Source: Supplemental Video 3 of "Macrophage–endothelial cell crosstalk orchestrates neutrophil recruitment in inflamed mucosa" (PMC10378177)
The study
The authors use intravital microscopy of the intestine in living, anaesthetised mice, with inflammation induced by LPS (100 µg, i.p., 24 h), to test whether macrophages, and the TNF-α they make, affect how neutrophils behave in and around blood vessels.

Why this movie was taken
It is the control of a bone marrow chimera experiment. Wild-type marrow was grafted into irradiated CX3CR1-EGFP reporter mice, so most gut macrophages come from the wild-type donor and are not fluorescent; the comparison group received TNF-α-knockout marrow. Imaging was from the serosal side of an exposed small intestine segment, by spinning disk confocal. Blue: PECAM-1 (CD31) antibody, outlining vessels. Red: Ly6G antibody, labelling neutrophils. Single panel, real-time acquisition; the printed clock runs from 0 to 30 s over 25 frames. No scale bar is visible in the frames seen.

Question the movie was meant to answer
How do neutrophils behave in and around the vessels of LPS-inflamed intestine in mice with wild-type donor macrophages?

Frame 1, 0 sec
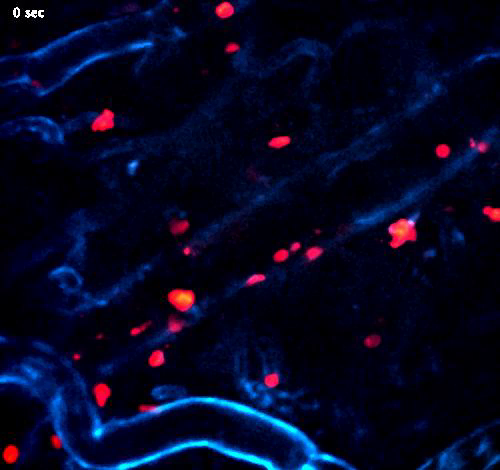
Endothelial cells, neutrophils and resident macrophages share this inflamed gut wall, but only the first two are labelled. PECAM-1 marks endothelium, strongest at cell junctions, and Ly6G marks neutrophils. The mostly donor-derived, wild-type macrophages are unseen. Normally, neutrophils leave flowing blood in venules by rolling on selectins, arresting through integrins bound to ICAM-1, crawling, then crossing the wall. In other tissues, macrophage TNF-α promotes this by raising endothelial adhesion molecules and chemokines. Here that TNF-α source should be intact, so this movie gives the baseline against which TNF-α-deficient marrow is judged.

After 24 h of LPS, neutrophils have already accumulated: some twenty Ly6G-positive bodies are scattered through the field. Several line up along one wall of the wide, faintly outlined diagonal vessel, probably a venule, as if adherent or crawling there. The narrower, strongly PECAM-1-positive vessel nearby has an almost neutrophil-free lumen, with a cell or two against its outer edge. Other neutrophils sit away from any visible wall and have probably emigrated, though unlabelled or out-of-focus capillaries could contain them. Shapes range from round to elongated and lobed; the lobed body beside the diagonal vessel could be a spreading cell or a small cluster. One frame cannot separate rolling, adherent and passing cells; the coming seconds should.

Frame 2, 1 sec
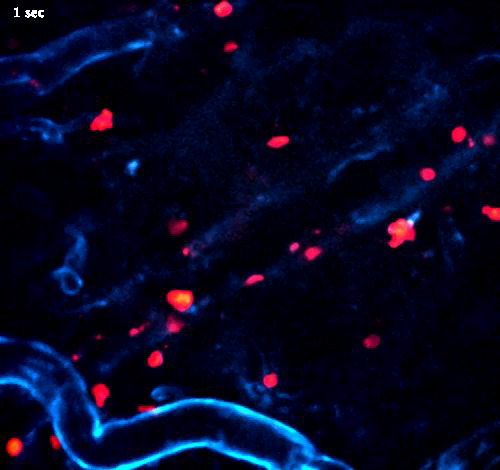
The venule's neutrophils now separate into two groups: cells held on the endothelium and cells moving with the blood. Most of the row along the lower wall of the diagonal vessel stays put while blood presumably flows past, as expected if integrins bound to ICAM-1 hold them. One cell in that row is gone, so the first note was wrong to group it with the adherent ones; it was rolling or passing, or had just detached.

Farther along the vessel, two round neutrophils sit where there was one. Their rounded shape fits rolling or near-wall transit, but with about a second between frames I cannot match them to earlier cells or be sure of flow direction.

The bulky neutrophils outside the vessel barely change, since tissue crawling takes minutes. One round cell below the bright vessel shifts too far for interstitial crawling, so it may lie in an unlabelled capillary. PECAM-1 changes probably reflect gut motion through focus, not junction remodelling.

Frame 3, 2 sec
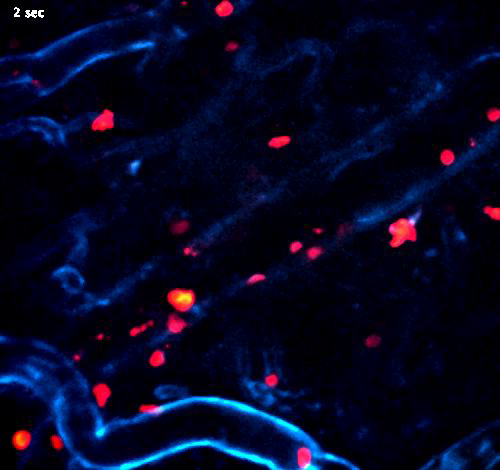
Neutrophils in the diagonal venule now look like rolling cells, supplying the motion the last note could not resolve. The two round cells just inside the lower wall are best matched to the pair seen a second ago, each displaced along the vessel axis away from the adherent row by roughly one and a half to two and a half cell diameters. Free-flowing cells usually go much faster, so brief selectin bonds are probably braking them, though swapped identities remain possible at this interval.

The adherent row holds its place, as do the lobed body and most neutrophils outside, apart from a small shared tissue shift. One venule thus supports both brief and firm attachment.

A neutrophil has appeared inside the strongly PECAM-1-positive vessel, against its wall, so that lumen carries neutrophils too; one frame cannot show whether it has stopped. The round cell below this vessel advanced about half a diameter, still too fast for interstitial crawling and supporting an unlabelled capillary.

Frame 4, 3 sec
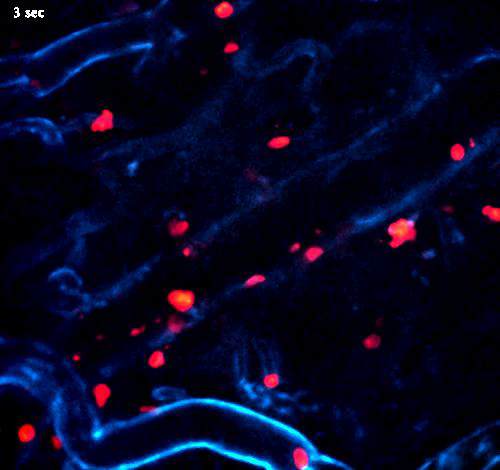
Rolling in the diagonal venule looks uneven. The nearer of the two rolling neutrophils keeps its direction but advances less than one cell diameter, slower than over the previous interval. Such stop-and-go motion is expected when the load passes between selectin bonds that keep forming and breaking. The cell ahead of it is no longer visible and has probably rolled out of view, since it was already near the edge. The adherent row behind them holds, including a flattened, elongated cell, a shape typical of firm adhesion.

The neutrophil inside the strongly PECAM-1-positive vessel keeps its place relative to the wall, so it is at least briefly arrested, not just passing. The round cell below this vessel advances about another half diameter the same way, strengthening the case for an unlabelled capillary.

Above the bright vessel, paired PECAM-1 lines look like capillary walls. A stationary neutrophil sits at the end of one pair, so it may be intravascular rather than emigrated.

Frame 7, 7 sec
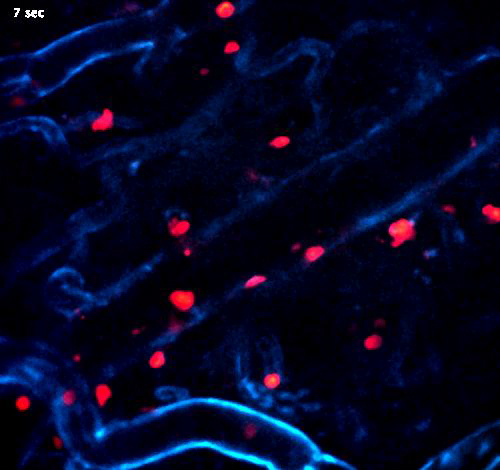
Neutrophils keep rolling in the diagonal venule, and their supply route now shows. The leading roller resumed its advance, covering about one and a half cell diameters per frame before leaving the field. At the other end, the round neutrophil I placed in an unlabelled capillary moved steadily up to the bend of the strongly PECAM-1-positive vessel, and a second entered behind it on a parallel path nearly two cell diameters to one side. Separate lanes need more room than a capillary gives, and both tracks lead toward the venule, so I now think these cells roll in its poorly labelled upstream continuation, passing under the bright vessel; the first cell's dimming there fits.

Inside the bright vessel, the wall-held neutrophil shifted slightly, and a dimmer cell then appears about three diameters along the lumen. If it is the same cell, its adhesion was brief and it was released into flow opposite to the venule's. The adherent row remains fixed, so its integrin bonds probably still resist the flow.

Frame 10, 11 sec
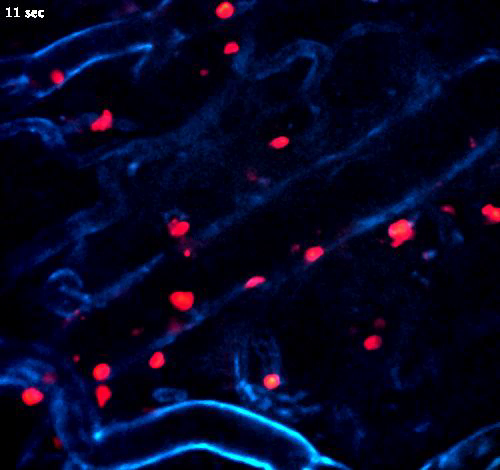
Neutrophils keep arriving in the venule one behind another, and the route proposed earlier holds up. The leading cell emerges from beneath the bend of the strongly PECAM-1-positive vessel, regains its Ly6G signal and continues toward the venule's lower wall. The second, in its parallel lane, dims where it crosses the same vessel farther upstream, and a third now follows in that lane. The first two advance about half to just over one cell diameter between frames, while the third covers at least two as it enters, so braking is not uniform even at the start of the route. The leader slows as it passes a stationary, teardrop-shaped neutrophil, probably because more selectin bonds are holding it, perhaps helped by contact with that cell, though its rolling already varied.

Another strongly PECAM-1-positive vessel, at the upper left, also supports slow transit: a neutrophil enters from its fork and advances along the lower wall by about a diameter per frame, as rolling would predict. The dim neutrophil in the bent vessel vanished within a frame, probably carried off by faster flow or out of focus. The adherent row stays fixed as rollers arrive upstream, so arrest remains selective.

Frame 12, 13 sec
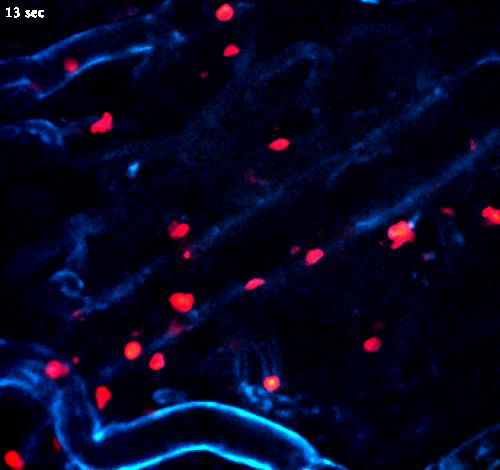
The leading neutrophil has broken free of its slow patch and now rolls just inside the venule's lower wall, as expected if it came through an upstream continuation of this vessel. It advanced little more than half a cell diameter while still near the stationary teardrop-shaped neutrophil, then about one and a half diameters once clear. That fits reversible selectin bonds, perhaps with drag from the teardrop cell, though uneven flow could also contribute.

Behind it, the third neutrophil keeps moving by roughly a diameter per frame while the dimmer second one slows, so they now overlap at the bend of the bright vessel. They may be touching, or passing at different depths. Another neutrophil appears farther back and could be the next arrival, though its route is not yet visible.

The neutrophil in the upper-left vessel still creeps forward, by a third and then two-thirds of a diameter. The adherent row and teardrop cell hold firm despite a slight tissue and focus shift.

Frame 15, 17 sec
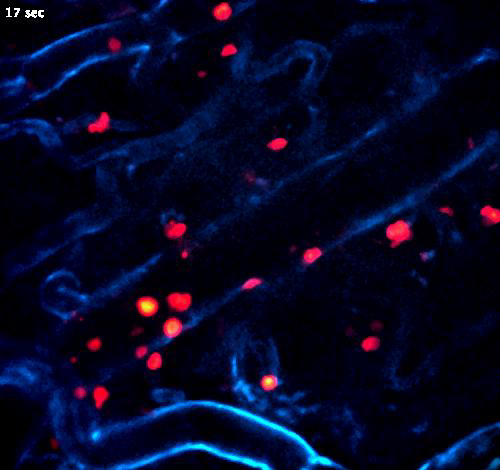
Neutrophils share one venular route but travel it at different speeds, as expected if each is braked by its own changing set of selectin bonds. The third neutrophil separates from the dimmer second one, so those two were not stably joined. It then jumps about three and a half diameters in one interval, probably briefly released into flow, and slows to about one diameter in the next. It travels farther from the lower wall than the leader, although it could be rolling on an out-of-focus wall.

The leader advances steadily by just under a diameter per frame and reaches a dim, wall-held neutrophil; whether it stops there is not yet clear. The second neutrophil stalls, then moves on. Behind it, the possible next arrival does join the route, dimming as it crosses beneath the bend.

The upper-left neutrophil advances and no longer tracks the lower wall. The adherent row remains fixed. Newly visible PECAM-1 outlines probably reflect a focus shift, not new vessels.

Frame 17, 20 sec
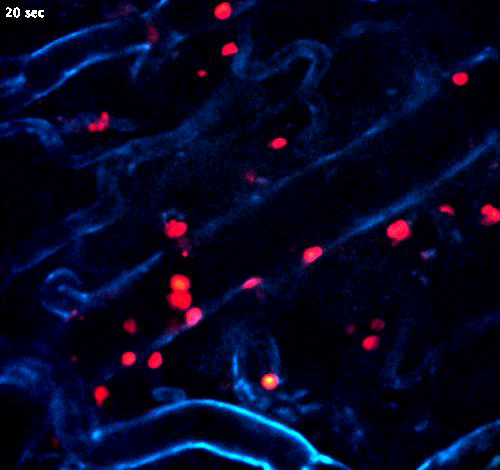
Rolling now extends to both walls of the venule, so the endothelium on each side probably presents enough selectin to brake neutrophils. A round neutrophil appears just inside the upper wall, far downstream, then advances about one and a third diameters in the same direction as the others. Near the lower wall, the leader does not stop at the dim, wall-held cell: it slows to about two-thirds of a diameter, then about half. A following cell covers about two diameters, catches up behind it and then is no longer distinct, so their identities are uncertain. The third neutrophil slows to about half a diameter as it reaches a stationary lobed cell, then moves past its side by more than one diameter without being captured.

The latest arrival regains its Ly6G signal beyond the bend and passes the teardrop neutrophil at nearly two diameters per frame, which weakens my earlier suggestion that contact with that cell slows rollers. The upper-left neutrophil jumps nearly two diameters, then slows and dims as it reaches a fork. The adherent row remains fixed, and no rolling cell clearly converts to firm arrest.

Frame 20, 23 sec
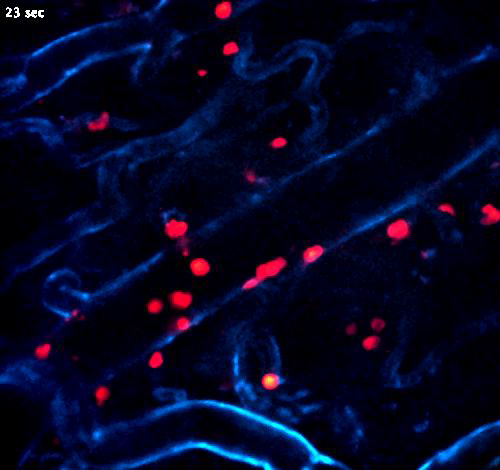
Selectin-braked rolling is giving way to near-stops in places, so the venule now has its best candidate for rolling turning into arrest. The third neutrophil, just past the stationary lobed cell, advances about four-fifths of a diameter, then a third, then barely moves. Integrin engagement could explain this, but a one-second stall could equally be a pause; adhesion is often scored only after about 30 s.

At the lower wall, two neutrophils now lie ahead of the leader's last position. The follower I lost was probably overlapping it, and one of them slipped ahead by about four diameters. The other catches up, and both slow beside an elongated adherent cell, perhaps through neutrophil-to-neutrophil contact or locally stronger endothelial binding.

Elsewhere rolling continues: the latest arrival covers over one diameter per frame, the dim second neutrophil regains Ly6G signal, and another enters beneath the bend. The upper-wall roller leaves downstream, and the upper-left cell fades. The original adherent row holds.

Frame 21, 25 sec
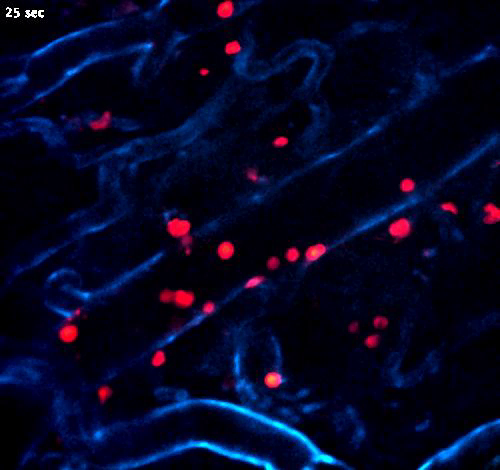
The venule's near-stops now prove reversible: selectin-braked neutrophils start rolling again, so the last note's best candidate for arrest was only a pause. The third neutrophil leaves the stationary lobed cell behind, advancing about one and a half diameters. Its bonds probably gave way before integrins could stabilise them. The two slowed cells beside the elongated adherent neutrophil come apart and now sit just past it, one dimmer than the other, which argues against a stable cluster.

A small neutrophil along the lower wall and the newest arrival beyond the bend each advance a similar distance, about one and a half to two diameters, so several rollers share a similar pace. The dimmer second neutrophil advances less and draws up against the upstream side of the lobed cell. That lobed cell has held this place since the movie began, so the pair is a slow roller meeting a long-attached cell, or passing it at another depth, and not a roller newly arrested.

Another round neutrophil appears far downstream near the lower wall, either after a fast jump or by coming into focus. The adherent row still holds, so no roller has demonstrably joined it.

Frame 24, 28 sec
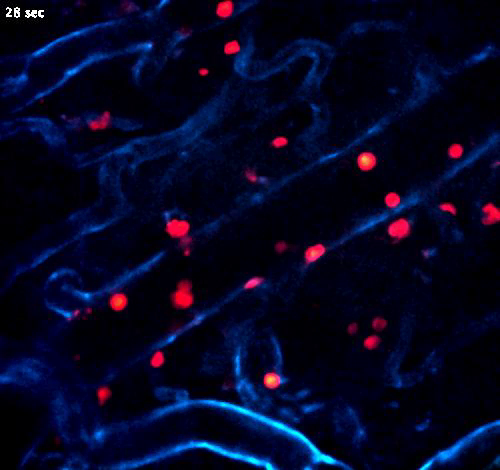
Rolling neutrophils in the venule again show how briefly their endothelial bonds hold. The third neutrophil is best matched to a cell that jumped about five diameters in one interval, then about three, then less than one. It was probably released into flow and then re-braked, though the first match is uncertain. The brighter of the two cells beyond the elongated adherent neutrophil seems to do likewise, passing the next adherent cell and slowing to about one diameter per frame. Its dimmer partner only creeps, and the downstream roller advances steadily.

Farther upstream, the dim second neutrophil creeps around the side of the long-fixed lobed cell and nearly stalls there, much as the third did earlier. Contact between the two cells could hold it back, or they may only overlap at different depths. The newest arrival slows to about two-thirds of a diameter per frame close against the upper wall, then advances nearly two, so that wall also seems to brake rollers. The small lower-wall cell is lost, probably into fast flow or out of focus. At the upper-left fork, a neutrophil appears, moves into a branch and fades.

The adherent row has now held for almost 30 s, close to the usual adhesion criterion.

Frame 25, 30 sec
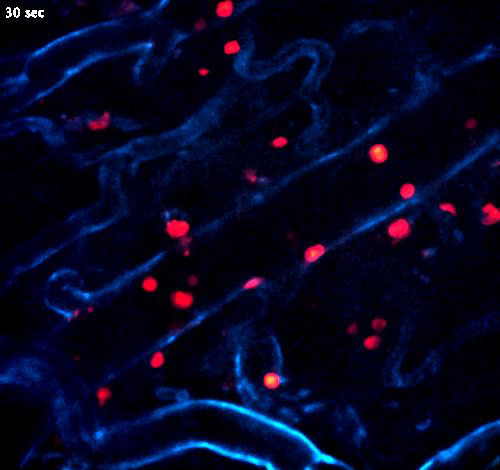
Neutrophils end the movie with most of the moving ones rolling, while a small fixed set holds firmly. The third neutrophil advances about four-fifths of a diameter and the roller near the lower wall just over one, as selectin braking predicts, while the newest arrival covers about two. The far downstream roller is probably the dim cell now farther from the wall, either released or leaving focus.

The dim second neutrophil pulls clear of the lobed cell, so that encounter was transient and the lobed cell keeps its original place. No roller has turned into a lasting arrest.

The clearly visible adherent cells, the lobed one included, have stayed put for the full 30 s, long enough for a commonly used adhesion criterion (PMC3919751), probably through integrins. One dim member of the row is no longer visible, probably because the focus changed, so it cannot be scored. Some of the row also sit just outside the PECAM-1 line, so I was too quick to call it all luminal; those may have emigrated earlier.

With wild-type marrow, this venule supports frequent rolling alongside stable adhesion, with no crossing seen. TNF-α's contribution needs the knockout comparison.

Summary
The inflamed venule slows neutrophils from flowing blood along its endothelium, while a smaller set holds fast. At 0 s, after 24 h of LPS, Ly6G-positive neutrophils already lie along and around the vessel. From 1 to 3 s, rounded cells advance roughly half to two and a half diameters per frame, as reversible selectin bonds would predict. If a neutrophil is about 10 µm across, one diameter per 1.25 s frame is about 8 µm/s, close to the 7 µm/s reported for leukocytes rolling in LPS-treated mouse mesenteric vessels (PMC3919751). From 7 to 17 s, successive neutrophils enter in parallel lanes beneath the strongly PECAM-1-positive vessel near its bend, and from about 18 s some also move along the opposite wall. Their progress is uneven: near-stops at 23 s release by 25 s, and some cells seem to jump several diameters, although the sampling makes those matches uncertain. Several cells at the venule's lower wall, and a lobed one overlying its lumen, stay put from 0 to 30 s, probably through integrins. No roller joins them for good, and no cell is seen crossing the wall. PECAM-1 outlines sharpen after about 17 s and a dim wall-held neutrophil fades, probably through a focus shift.

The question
Partly. With wild-type donor marrow, many neutrophils interact with the venule: most of the moving ones behave as if rolling, a few are stably attached, and others sit outside the visible walls. Clocks 0 and 3 show displacement past fixed cells, 13 and 23 show successive arrivals and temporary slowing, and 30 shows the fixed cells still in place. Thirty seconds is enough to score adhesion, but too short to judge crawling or emigration, and one optical plane cannot place every cell inside or outside a vessel. Macrophages and TNF-α are not visible here. In the companion movie with TNF-α-knockout marrow, neutrophils also pass slowly through the vessel, but none stays fixed on the main vessel's wall for 30 s, whereas about fifteen bodies stay fixed across this whole field. That fits a need for donor-cell TNF-α in firm adhesion more than in rolling, but it is one movie per group with different vessels, so counts across mice are needed. TNF-α-knockout marrow would also remove the cytokine from other blood cells, so the comparison alone does not single out macrophages.

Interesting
Traffic differs between neighbouring vessels. The bent, strongly PECAM-1-positive vessel carries few neutrophils, and one possibly moved opposite to the venule's flow. It may be an arteriole, since arterioles in most tissues support little leukocyte adhesion (PMC5438556), or a vessel with less selectin; I am moderately confident of the contrast, not its cause. Smooth-muscle actin or ACKR1 labelling, P-selectin staining and flow tracers would test this.

Arrest seems selective. Fixed neutrophils hold while rollers pass and even seem to touch them, and at least two rollers slowed beside the lobed cell before moving on. Local ICAM-1 or chemokine patches, contact between neutrophils, or differences in neutrophil activation could explain this. I am confident of the pattern, less so of any explanation. Longer imaging with ICAM-1 labelling and integrin blockade would help separate them.

Small Ly6G-positive spots, well below cell size, persist near the venule's walls, as at 0 and 13 s. They could be membrane remnants, tips of cells mid-crossing, out-of-focus cells or antibody aggregates. My confidence is low; fast z-stacks with a genetic neutrophil reporter and isotype controls would distinguish them.

